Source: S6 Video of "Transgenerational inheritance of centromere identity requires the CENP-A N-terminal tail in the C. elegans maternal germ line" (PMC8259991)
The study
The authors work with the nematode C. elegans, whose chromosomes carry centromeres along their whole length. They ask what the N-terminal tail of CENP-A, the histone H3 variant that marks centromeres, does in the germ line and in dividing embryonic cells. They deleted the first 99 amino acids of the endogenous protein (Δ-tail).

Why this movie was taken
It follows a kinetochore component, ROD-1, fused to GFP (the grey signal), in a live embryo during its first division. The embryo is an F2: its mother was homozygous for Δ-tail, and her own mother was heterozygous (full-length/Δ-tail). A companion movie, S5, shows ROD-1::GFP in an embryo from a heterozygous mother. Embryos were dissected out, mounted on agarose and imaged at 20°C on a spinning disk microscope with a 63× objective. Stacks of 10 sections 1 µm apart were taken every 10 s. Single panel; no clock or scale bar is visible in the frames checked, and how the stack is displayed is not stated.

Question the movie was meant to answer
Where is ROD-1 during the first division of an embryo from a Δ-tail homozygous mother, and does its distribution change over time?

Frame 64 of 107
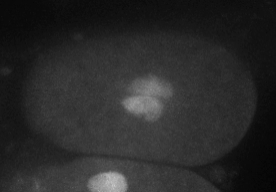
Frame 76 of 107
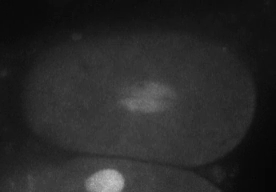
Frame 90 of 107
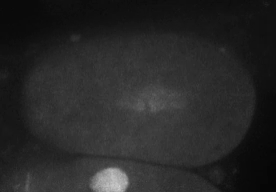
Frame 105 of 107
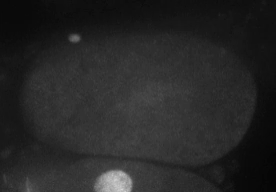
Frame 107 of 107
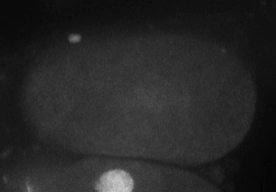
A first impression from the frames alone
Transient dark gap flanked by ROD-1 patches: excluded chromosome mass or short-lived residual kinetochores. Frames: after probable envelope breakdown a narrow gap cuts across the haze. It is clear at 82, weaker at 85, and sharp again at 88-90 with a broad patch on each side and a fainter lump further toward the posterior pole. It is absent at 91, one 10 s step later. Established: a C. elegans metaphase plate carries outer-kinetochore protein on both poleward faces, so two patches around a dark band resemble a weak, partial version of that arrangement. Inference: either unlabelled chromosomes displace loose ROD-1, or a few oocyte-derived chromosomes recruit a little ROD-1 and then lose it. The second would mean the loss of centromere function is not all-or-none. No equivalent gap is clear in the sperm-derived half. Chromosome movement or a depth shift could explain the sudden disappearance.

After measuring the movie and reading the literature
Dark band in a kinetochore-less spindle
In the one filmed worm embryo of this kind, a narrow dark band crosses the egg-derived half of the glowing spindle region for about 40 seconds; chromosomes pushing loose protein aside is the likelier cause, but no chromosome label was present to test it.

The deciding test cannot be run: the single F2 ROD-1 embryo has no chromosome label (0 of 1), so what lies in the dark band is unknown.

What is seen. After envelope breakdown ROD-1 lingers in the former nuclear space as two hazy halves. In the oocyte-derived half a band crosses the haze in 4 of 4 successive exposures (79, 82, 85, 88; frames are stored in triplicate). It is 9.5-19.6 levels deep against at most 6.0 in cytoplasm measured in the same way, and a remnant of 7.5 against 3.6 remains at 91. The first reader's one-step disappearance is therefore wrong. Shallower dips occur at 70-76. The sperm half has none above the null.

What it means. I favour, at about 60%, compacted oocyte chromosomes displacing loose ROD-1. The flanking patches fade with the haze, apart from one small rise on the left, and their excess is already present at 76, before the gap is sharp. They are broad patches, whereas the F1 embryo shows thin paired lines 4-6 px apart up to its frame 85. In another F2 embryo with labelled histone, the oocyte set briefly forms a narrow crosswise mass, then stretches along the spindle. That would make and then erase such a band, but it is one embryo, not time-matched.

Several measurements go the other way. The gap floor sits at the level of a smooth haze fit, not clearly below it; the left excess rises from 4.9 to 10.4 between 79 and 88; and a two-flank curve beats a hump with a hole in 5 of 6 exposures from 76 to 91, although it also does so at 70 and 73. The flank spacing of 13-18 px overlaps that of late, separating F1 lines. The sperm set should cast a shadow too and does not. Weak residual ROD-1 (about 13%) and simply uneven haze (about 15%) therefore remain open. Repetition is not established: the F2 HCP-4 movie exceeds twice the null in 2 of 15 exposures, at different positions, and KNL-2 does not show it convincingly.

The paper states that no kinetochore forms and, in the passages and stills examined, does not mention or show the band. The nearest known result is LIN-5 excluded from labelled chromosomes in the spindle region of the same zygote (PMC9273622). What is left is a modest, probably ordinary observation in one embryo. It neither proves exclusion nor gives good evidence for partial centromere function. ROD-1 with a histone marker in several F2 embryos, section by section, would settle it.

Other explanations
1. Short-lived residual ROD-1 on some oocyte chromosomes, about 13%. For: flank excess 5-13 levels, floor at haze level, lower BIC for two flanks in most exposures, left excess rising 79 to 88. Against: excess precedes the sharp gap; overall fading; no thin lines; no paired lines in F2 HCP-4 or KNL-2. Spacing argues only against a metaphase-like pair: 13-18 px overlaps S5's late, separating lines at frame 91. Brightness likewise: S5 peaks are 54-196 above background at 70-85 but only 10-46 at 91, and display scaling between files is unknown.
2. Uneven leftover haze, two patches of nuclear ROD-1 with no chromosome between, about 15%. For: patchy lower half already at 61-76. Against: sharp narrow edge at 82 and 88. Not separable without chromatin.
3. Focus or depth change as sole cause, about 7%; quite possibly contributes to fading at 91. Projection mode is unstated.
4. Remnant pronuclear membrane, about 4%. Fits the lengthwise seam between halves (PMC8956289), not a crosswise gap inside one.
5. Noise or compression, about 1%: excluded by nulls over four exposures.

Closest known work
Nearest, PMC9273622 (opened, passages): dynein regulators accumulate in the bulk spindle region of C. elegans zygotes, and LIN-5 is excluded from the chromosome region. Same: a hole in a spindle-region haze, there matched to labelled chromosomes. Differs: LIN-5, nocodazole, normal centromeres. Left as new: only a similar-looking band in ROD-1 in one kinetochore-null embryo, unverified by chromatin.
PMC8956289 (opened, passages): CENP-A-depleted zygotes fail to align chromosomes and do not sever membranes between pronuclei. Same: kinetochore-null zygote with parental halves apart. Differs: no ROD-1.
PMC8714079 (opened, passages): knl-2 RNAi summarised as complete failure to recruit kinetochore proteins. Differs: no soluble haze in passages read.
PMC6303103 (opened, passages): residual RZZ at kinetochores without BUB-1. Relevant to rival 1; CENP-A not removed in passages read.
PMC11423810, PMC5818066: seen in search only.

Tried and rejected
Single-frame artefact: rejected (four separate exposures). Disappearance in one 10 s step: rejected (remnant at 91). Gap in the sperm half: none above null. Model choice by BIC: does not favour the hole in most exposures, and is not specific because it prefers two flanks before the gap too. Gap floor below haze: not shown. Repetition in S8 and S2: not established. The axis-aligned scan misfits S5 and main 58-64 (plate or pronuclear seam), so it is relied on only for main 79-91. Earlier draft statements withdrawn: that flanks never rise, that S8 repeats the gap, and that spacing and brightness differ from S5 at every stage.

